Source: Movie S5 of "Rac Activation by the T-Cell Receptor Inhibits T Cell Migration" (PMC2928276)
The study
The authors study how signalling from the T-cell receptor affects the shape, cytoskeleton and movement of cultured human T cells. Cells are held on plates coated with anti-CD3 antibody, which engages the receptor, or with control antibody for 45 min, then removed and placed on coverslips coated with ICAM-1, an adhesion ligand for T-cell integrins.

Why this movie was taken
It is the control in a pair of movies on microtubule behaviour; its partner shows an anti-CD3 pre-treated cell. The living cell, not stimulated with anti-CD3, was transfected with EB3-GFP, a protein that binds microtubule tips. Left panel: phase contrast, showing cell shape. Right panel: GFP fluorescence of the same cell in greyscale, brighter where there is more EB3-GFP. One frame every 5 s for 150 s (30 frames); the methods give a 100x objective for live GFP imaging. There is no printed clock or scale bar.

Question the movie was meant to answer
Where is EB3-GFP in a control T cell on ICAM-1, and does its signal move in any particular direction relative to the cell's shape and movement?

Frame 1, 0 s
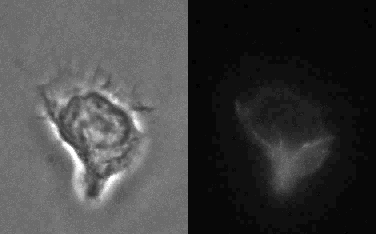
This T cell has the front-to-back layout of a crawling lymphocyte. On ICAM-1, the integrin LFA-1 grips the surface while actin assembly pushes out a thin front, and myosin contraction in other migrating T cells pulls in the rear, the uropod. Here a flat, spiky fringe of membrane spreads from one side of the rounded cell body, and the opposite end narrows to a thick, halo-edged stalk, probably the uropod; one frame cannot show whether the cell is moving.

Microtubules normally radiate from a centrosome that sits behind the nucleus in migrating T cells, and EB3 gathers on their growing plus ends, though at high expression it can also coat the lattice. EB3-GFP is strongest in the narrow rear, with streaks running forward along one flank and obliquely to the other side of the cell. It is faint over the broad cell body, where the nucleus probably excludes it and displaces microtubules, and almost absent from the fringe. The streaks probably follow microtubule bundles, while the diffuse rear signal may include unbound EB3 in thick cytoplasm.

Without prior receptor engagement, this cell gives the baseline: does EB3 stay rearward, and does its signal travel toward the front, the tail or neither?

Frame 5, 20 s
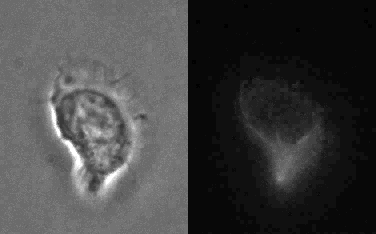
The T cell is narrowing onto a single front-rear axis. It draws in the thin lobe on its flank and folds back its side spikes, while the spiky fringe ahead of the body stays spread and keeps remodelling. The rounded body becomes a smoother oval and the tail tip advances only slightly, so this is more a change of shape than a crawl. Probably cortical myosin contraction and release of LFA-1 contacts at the sides pull the flank in, while actin assembly sustains the front.

The microtubule array follows: the oblique EB3-GFP streak swings inward with the retracting flank, so the two arms now form a V cupping the dark, probably nuclear region, with faint signal curving around it. EB3-GFP remains concentrated rearward. A compact bright spot in the tail at 20 s could be the centrosome coming into focus, but needs to persist. I cannot follow individual tips between frames, so the arms' swing reflects cell shape, not directed microtubule growth.

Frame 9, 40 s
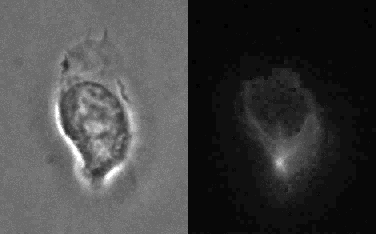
The T cell is now crawling, so the shape change noted earlier has become movement. The front goes first: the side spikes disappear and a single thin lobe pushes ahead of the body, mostly between 20 and 30 s, then roughly holds its position with a few spikes at its edge. Body and tail follow by similar distances as the stalk shortens. Probably actin assembly drives the front, LFA-1 grips ICAM-1 beneath it, and myosin contraction brings up the rear. By 40 s a dark clump sits at one corner of the lobe and a fold lies along the opposite flank, perhaps where membrane has lost its grip.

The compact EB3-GFP spot blurs at 25 s but then persists and sharpens, with streaks converging on it, which strengthens the case for the centrosome. It advances more than twice as far as the tail and about four times as far as the nuclear texture, closing roughly a quarter of its distance to the probable nucleus while staying behind it. The array's centre is therefore moving within the cell, not just riding with it; motors or actomyosin flow could do this. Its brightening may be partly a focus change. The EB3-GFP arms show farther along both sides of the nuclear region, but only haze at the lobe's base. This shift does not show which way individual microtubules grow.

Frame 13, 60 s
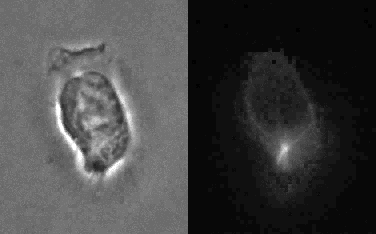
The T cell's advance has become uneven: the front stalls and folds while the body keeps coming. The clump at one corner of the lobe grows by 45 s, and by 50 s the spiky edge has become a dense transverse ridge, slightly behind its former limit, which persists to 60 s. This is probably a ruffle, where actin still assembles but the membrane lifts because its grip on ICAM-1 is too weak. The body moves steadily into the lobe, the last flank fold disappears by 50 s, and the rear advances less, so the body lengthens slightly.

The probable centrosomal EB3-GFP spot again outruns the cell, moving about twice as far as the tail or the nuclear texture, and it now lies at roughly half its 20 s distance from the nuclear region. By 60 s it is also stretched along the front-rear axis. It may be pulled toward the nucleus, or tilting microtubule bundles entering focus may exaggerate the shift. Faint EB3-GFP now reaches through the lobe almost to the ridge. This haze probably reflects cytoplasm filling it; I see no separate tips travelling there, and the strongest signal stays rearward.

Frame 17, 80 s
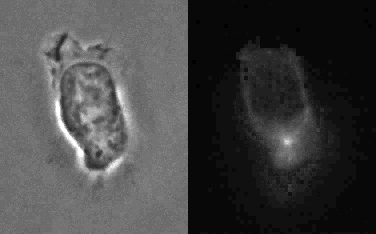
The T cell restarts its front by replacing the folded ridge with new protrusion. The ridge holds until 70 s, extending back along one flank. By 75 s it breaks up, and a thin lobe with a dark fold pushes forward from one front corner, with a smaller spiky patch at the other. Probably actin assembly now finds better LFA-1 grip at the corners, though the ruffle could simply be collapsing. The body keeps advancing and narrows at its front while the tail barely moves, so the cell lengthens, perhaps because rear adhesions still hold.

The stretched EB3-GFP streak resolves into a compact spot with a trailing strand, which fades into diffuse signal by 80 s. This favours a centrosome plus a microtubule bundle in the tail over one stretched structure. The spot moves slightly forward with the body, still behind the nuclear region. The arms straighten into a U along both flanks, and faint signal reaches the new lobe's base. I see no separate tips running forward or rearward.

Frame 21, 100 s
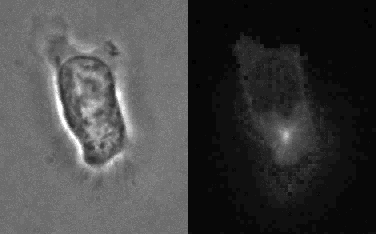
The T cell now commits to one front corner. The dark fold there shrinks to a compact patch by 90 s and has nearly gone by 95 s, while a thin, low-contrast lobe spreads ahead of it, fastest from 85 to 95 s and then slowing. This supports restarted protrusion over simple ruffle collapse: actin assembly is probably pushing out membrane that now grips ICAM-1 well enough to lie flat. The competing patch at the other corner shrinks to a small dark remnant. The body creeps steadily forward, and the tail, nearly stalled before, follows a little over half as far, so the cell still lengthens but more slowly. Rear adhesions are probably releasing under myosin tension; faint streaks left behind the tail may be retraction fibres.

The centrosome-like EB3-GFP spot travels forward about as far as the body, with short strands converging on it by 95 s. It stays behind the nuclear region and no longer gains on it as it did before 60 s, so over this interval it could simply be carried by the cell. Faint EB3-GFP fills only the base of the chosen lobe, leaving its thin outer part empty, while the flank arms dim, perhaps from bleaching or focus. I still cannot resolve individual tips, so the direction of microtubule growth remains open.

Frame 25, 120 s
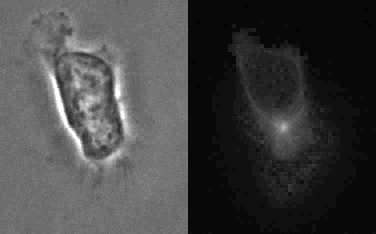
The T cell keeps crawling slowly behind its chosen front. The lobe at that corner extends a little and gains dark specks and folds from 110 s, while the rival patch fades almost completely. Actin assembly is probably still pushing there, with some membrane lifting again. Body and tail advance by similar small amounts, so the rear is keeping up and lengthening stops.

The probable centrosome moves forward steadily, nearly twice as far as the tail and clearly farther than the nuclear texture, so it gains a little on the nuclear region while staying behind it. This resumes, more weakly, the approach made before 60 s, after a stretch when it only kept pace with the cell. Microtubule motors or myosin-driven flow may draw it up, though focus could contribute. Its trailing strand fades by 110 s. The EB3-GFP arms sharpen into a rim around the nuclear region, probably microtubules bending around the nucleus; their partial recovery argues that the earlier dimming was largely focus rather than bleaching. Faint EB3-GFP follows the lobe's base, but individual tips remain unresolved.

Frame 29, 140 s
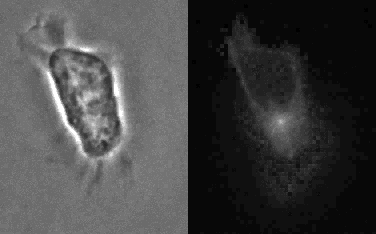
The T cell is turning toward its chosen front corner. The thin lobe stops gaining ground ahead and spreads sideways into a point, while its inner part darkens from scattered specks into one broad dense patch; actin assembly has probably shifted sideways as thicker cytoplasm fills in behind. The front of the body leans after it from about 130 s, while the tail creeps forward a similar small distance. A strand left behind the tail becomes distinct, supporting retraction fibres held by remaining adhesions.

The centrosome-like EB3-GFP spot blurs briefly at 125 s, then again advances somewhat faster than the body. The rear edge of the nuclear region moves forward too, so the gap between them hardly changes; the two may be moving together. The EB3-GFP arm on the turning side straightens toward the lobe. EB3-GFP extends farther into the lobe, mostly by 130 s. There it is dim compared with the rear but at least as bright as over the nuclear region, and it matches the dense inner patch while the thin outer point stays nearly empty. Thicker cytoplasm carrying unbound EB3 could explain it as well as microtubules entering. No individual tips are resolved.

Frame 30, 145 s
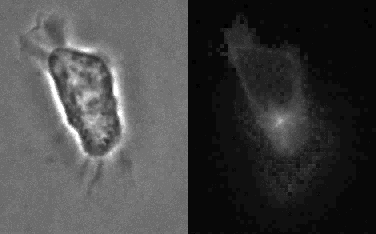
The T cell barely changes in these last 5 s: its leading lobe holds the same outline and dense inner patch, the body narrows slightly just ahead of the tail, and the tail tip and the strands behind it stay almost in place. One interval is too short to say whether the turn has paused.

The centrosome-like EB3-GFP spot becomes a short oblique streak with strands fanning from it, while the flank arms soften. Microtubules around the centrosome may have tilted into focus, but similar blurring has reversed before, so I would not call this new growth.

Over the whole movie, this unstimulated cell keeps EB3-GFP strongest behind the probable nucleus, with arms along both flanks and dimmer signal in the thicker part of the lobe. The array moves forward with the crawling cell, and its centre gains on the nucleus, mostly between 20 and 60 s. Single tips remain unresolved. In other cells, EB3 comets average about 13 micrometres per minute, or about one micrometre in 5 s [PMC3404095], and the partner anti-CD3 cell shows separate comets at this same interval. Sampling alone therefore does not hide them here; the thicker, bundled rear and compressed fluorescence probably do. Net growth toward front or tail remains undetermined.

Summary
This unstimulated T cell crawls on ICAM-1 with a thin front, a rounded body and a narrow rear, probably driven by actin assembly, LFA-1 grip and myosin contraction. From 0 to 20 s it draws in its flank with little advance. By 40 s a single lobe leads and the rear stalk shortens. The lobe begins folding at one corner and becomes a ridge by 50 s, which holds until 70 s while the body keeps coming. New protrusions start at two front corners by 75 s. One wins by about 95 s, and the cell leans toward it from about 130 s. The tail slows between 60 and 90 s, so the cell lengthens, then keeps pace.

EB3-GFP marks a microtubule array centred behind the probable nucleus, the usual layout in migrating T cells [PMC2808253]. Two arms form a V, then a U along the flanks. A compact spot, probably the centrosome, appears at 20 s, persists through brief blurring and travels forward about twice as far as the tail. Most of its approach to the nucleus is over by 60 s. Dimmer signal follows into the thicker part of each lobe after it forms.

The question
The movie answers this partly. The location is clear: EB3-GFP is strongest behind the nuclear region throughout, with arms along both flanks (0, 40, 80, 120 and 145 s). The leading lobe has only haze at its base at 40 s; at 145 s signal fills its dense inner part but hardly its thin outer part.

The signal as a whole moves forward with the crawling cell, and its bright centre outpaces the tail from 20 to 145 s. That is movement of the array, not evidence of microtubule growth direction. Individual tips cannot be followed, so directed growth toward front or tail is neither shown nor excluded. The 5 s interval is not the whole reason: the partner anti-CD3 cell, filmed at the same interval, is flatter and shows separate comets spread around its bright centre. Here the cell is rounder, its array is bundled, and the compressed fluorescence could have erased faint moving tips. The contrast in layout is plain, but one cell of each kind cannot show that anti-CD3 causes it.

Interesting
1. The probable centrosome halves its distance to the nuclear region between 20 and 60 s, keeps pace from about 65 to 100 s, then gains slightly. The main approach comes while the rear stalk shortens and the front folds. Motors or actomyosin flow could reposition it. I am fairly sure of the movement, less of its cause, because focus changes. Z-stacks with centrin and nuclear labels, with dynein or myosin II inhibited, would test this.

2. Two front corners protrude from 75 s, and faint EB3-GFP lies at the base of both, but only one persists. Its new thin lobe is empty of EB3-GFP at 90-95 s and fills later, from the inside. Actin and adhesion may extend the front before microtubules enter, though haze in thicker cytoplasm could mimic entry, and signal already at the base means a microtubule role in choosing the corner is not excluded. Imaging actin, EB3 and a cytoplasmic volume marker together, with low-dose nocodazole, would test this.

3. EB3-GFP forms continuous arms here but distinct comets in the partner cell. EB3 may coat microtubule lattices in this cell through higher expression, or comets may blur within bundles in a thick, compressed image. I cannot choose between these. Low-expressing control cells with labelled tubulin, imaged near the coverslip at one-second intervals or faster, would separate them.

